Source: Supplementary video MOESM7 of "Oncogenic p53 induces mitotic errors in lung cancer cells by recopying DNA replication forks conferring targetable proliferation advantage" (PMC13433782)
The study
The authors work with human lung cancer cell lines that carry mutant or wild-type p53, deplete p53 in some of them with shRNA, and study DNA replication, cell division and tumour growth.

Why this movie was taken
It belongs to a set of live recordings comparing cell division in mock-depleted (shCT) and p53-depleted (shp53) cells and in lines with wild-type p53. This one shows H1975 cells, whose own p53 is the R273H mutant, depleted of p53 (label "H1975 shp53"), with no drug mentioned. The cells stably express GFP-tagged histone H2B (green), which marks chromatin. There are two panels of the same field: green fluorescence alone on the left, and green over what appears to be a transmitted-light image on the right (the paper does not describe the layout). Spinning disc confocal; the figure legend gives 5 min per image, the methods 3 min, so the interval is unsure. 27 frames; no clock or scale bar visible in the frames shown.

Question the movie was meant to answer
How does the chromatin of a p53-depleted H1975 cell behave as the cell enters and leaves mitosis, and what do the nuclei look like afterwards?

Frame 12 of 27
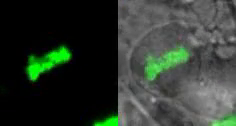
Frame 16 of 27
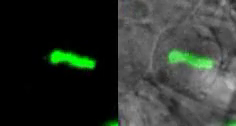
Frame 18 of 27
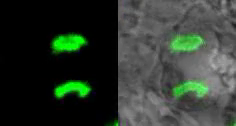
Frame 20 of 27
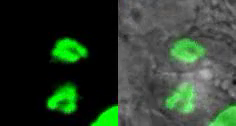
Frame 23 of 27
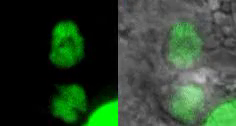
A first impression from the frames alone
Matched protrusions on the two sisters may trace back to one late-aligning chromosome group. Seen: in frame 12 a chromatin spur projects at one plate end. The same end stays thicker in frames 14-17 and has a faint speck beside it in frame 16. In frames 18-21 one separated mass carries a faint tag on that side, facing the midzone, and in frame 22 a dim lobe lies there. In frames 21-25 the sister carries a wisp on the same side, facing back. Both features merge into their nuclei. Established: sister arms that separate late can trail in anaphase, and histone-free ultrafine bridges can link masses that look separate. Inference: the same late-aligning chromosome may have separated last, leaving paired trailing arms that were rescued before becoming a micronucleus. The earlier notes treat these features one by one. Continuity is uncertain because the tag is faint, the sister mass turns between frames 20 and 21, and this is a single optical plane.

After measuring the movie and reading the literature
Facing chromatin bumps seen, shared origin unproven
In the one dividing cancer cell filmed here, both daughters briefly show small chromatin bumps that roughly face each other, but nothing traces the bumps to one chromosome, and the outlines of other filmed cells are also uneven.

The claim that needs testing, one chromosome group followed from plate to both daughters, cannot be tested here: this is one division of one cell, one optical plane, no chromosome marked.

What is seen. In frame 12 a dim spur stands at the left plate end; by frame 13 it has joined the plate. That end is 12-23% thicker than the other in 5 of 5 frames (13-17), and in frame 16 alone a faint tail extends about 5 px beyond it. After separation the upper mass has a weak lower-left tag, passing the detector in 1 of 4 frames, and a dim lobe in frame 22; the lower mass has an upper-left wisp in 5 of 5 frames, 21-25.

Evidence against a link. In frames 18-19, when trailing arms should be plainest, the lower mass is a smooth arc with its ends away from the midzone, and in frame 20 its flagged speck is on the opposite side. The wisp appears as the mass jumps from 770 to 1199 px, through turning, decondensation or focus. The midzone is empty in frames 18-20 (maximum 10 counts), though clipped black could hide a very faint link. The frame 21 outlines carry four and six peaks.

Evidence for a link. All the features lie on the left, and the two frame 21 hits at the lower threshold face each other. My control count is mixed: loosely same-sided peaks occur in 2 of 8 main frames and 9 of 18 frames of four control cells, but with a stricter limit it is 2 of 8 against 1 of 18. The measure misses frame 21, so it decides nothing.

Other movies. None of 5 shows the exact sequence. One wild-type p53 H460 cell has a plate-end spur in frame 6 and a faint same-side thread between the sisters in frame 7. One H1975 shCT cell has an unmatched speck and projection. Two field movies were only sampled.

The paper scores segregation defects, micronuclei and multinucleation, lower after p53 depletion, and arrows a plate projection in another shp53 cell; Fig. 7 adds nothing on paired bumps. Fig. S4A could not be opened. The proposed biology is known: marked late-aligning chromosomes lag more, and most lazy kinetochores are rescued.

Conclusion: in this one cell bumps are present and roughly face each other; their cause is untested. Unrelated roughness is likeliest (about 65%, a judgement). Fast z-stacks with a photoactivated plate-edge chromosome would decide.

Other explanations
1. Late-separating sister arms of one late-aligning chromosome group: about 12%. FOR: left-sidedness through frames 12-25; late-aligning chromosomes lag more (PMC6359495). AGAINST: smooth lower sister in frames 18-19, empty midzone, one-frame tail. Missing test: marked plate-edge chromosome.
2. Tag and wisp are paired trailing arms but unrelated to the spur: about 15%. FOR: they face each other in frame 21; stricter control count 2 of 8 against 1 of 18. AGAINST: the lower one appears three frames after separation, 30 deg off mirror. Missing test: z-stack, PICH/BLM.
3. Codec or focus artefact for most of the set: about 8%, higher for the frame-16 speck and the frame-22 lobe. FOR: grey luma-only specks, straight lobe edge, clipped black. AGAINST: lobe in register in both panels; wisp lasts five frames.
4. Effect of p53 depletion: not testable on one cell and not favoured; one wild-type H460 cell has a spur then a same-side thread, and the paper plots fewer defects in shp53.

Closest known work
Nearest: PMC6359495 (opened, passages). Photoactivated late-aligning chromosomes in cultured human cancer cells lag more often in anaphase; the untreated series was too small for significance, so a CENP-E inhibitor was used. Same: late alignment linked to lag. Different: the chromosome was marked; no paired protrusions, no p53.
PMC8629432 (opened, passages): most lazy kinetochores are corrected in anaphase and metaphase behaviour forecasts lag; 18% of DMSO-treated cells had at least one lazy kinetochore. Same: rescue before micronucleus. Different: RPE1 kinetochores in 3D.
PMC10035514 (opened, passages): some misaligned chromosomes align before anaphase, and misaligned chromosomes give fewer micronuclei than lagging or bridge chromosomes.
PMC4718638, PMC6226235 (abstracts only): chromatin and ultrafine bridges.
Left as new: only the facing position of two bumps in one cell, which is not shown to mean anything.

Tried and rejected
Midzone thread in frames 18-20: none, while H460 frame 7 shows one. Frame-22 lobe as a pure codec block: not established, since it is in register in the overlay and its edge coherence (8.4) is within the range of other frames (up to 15.1). Frame-16 speck as a lasting feature: no, 1 frame. Uniqueness of the pair: no. Control peak count: loose count does not favour the main movie (2 of 8 against 9 of 18), strict count does (2 of 8 against 1 of 18); it fails on frame 21, many control frames failed segmentation (H460 cell C gave none), and frames within a cell are not independent, so neither count is used as proof. Random-angle simulation: rough, as peaks are not uniformly placed. Lower-mass values in frames 22-25 may be affected by the bright neighbour.

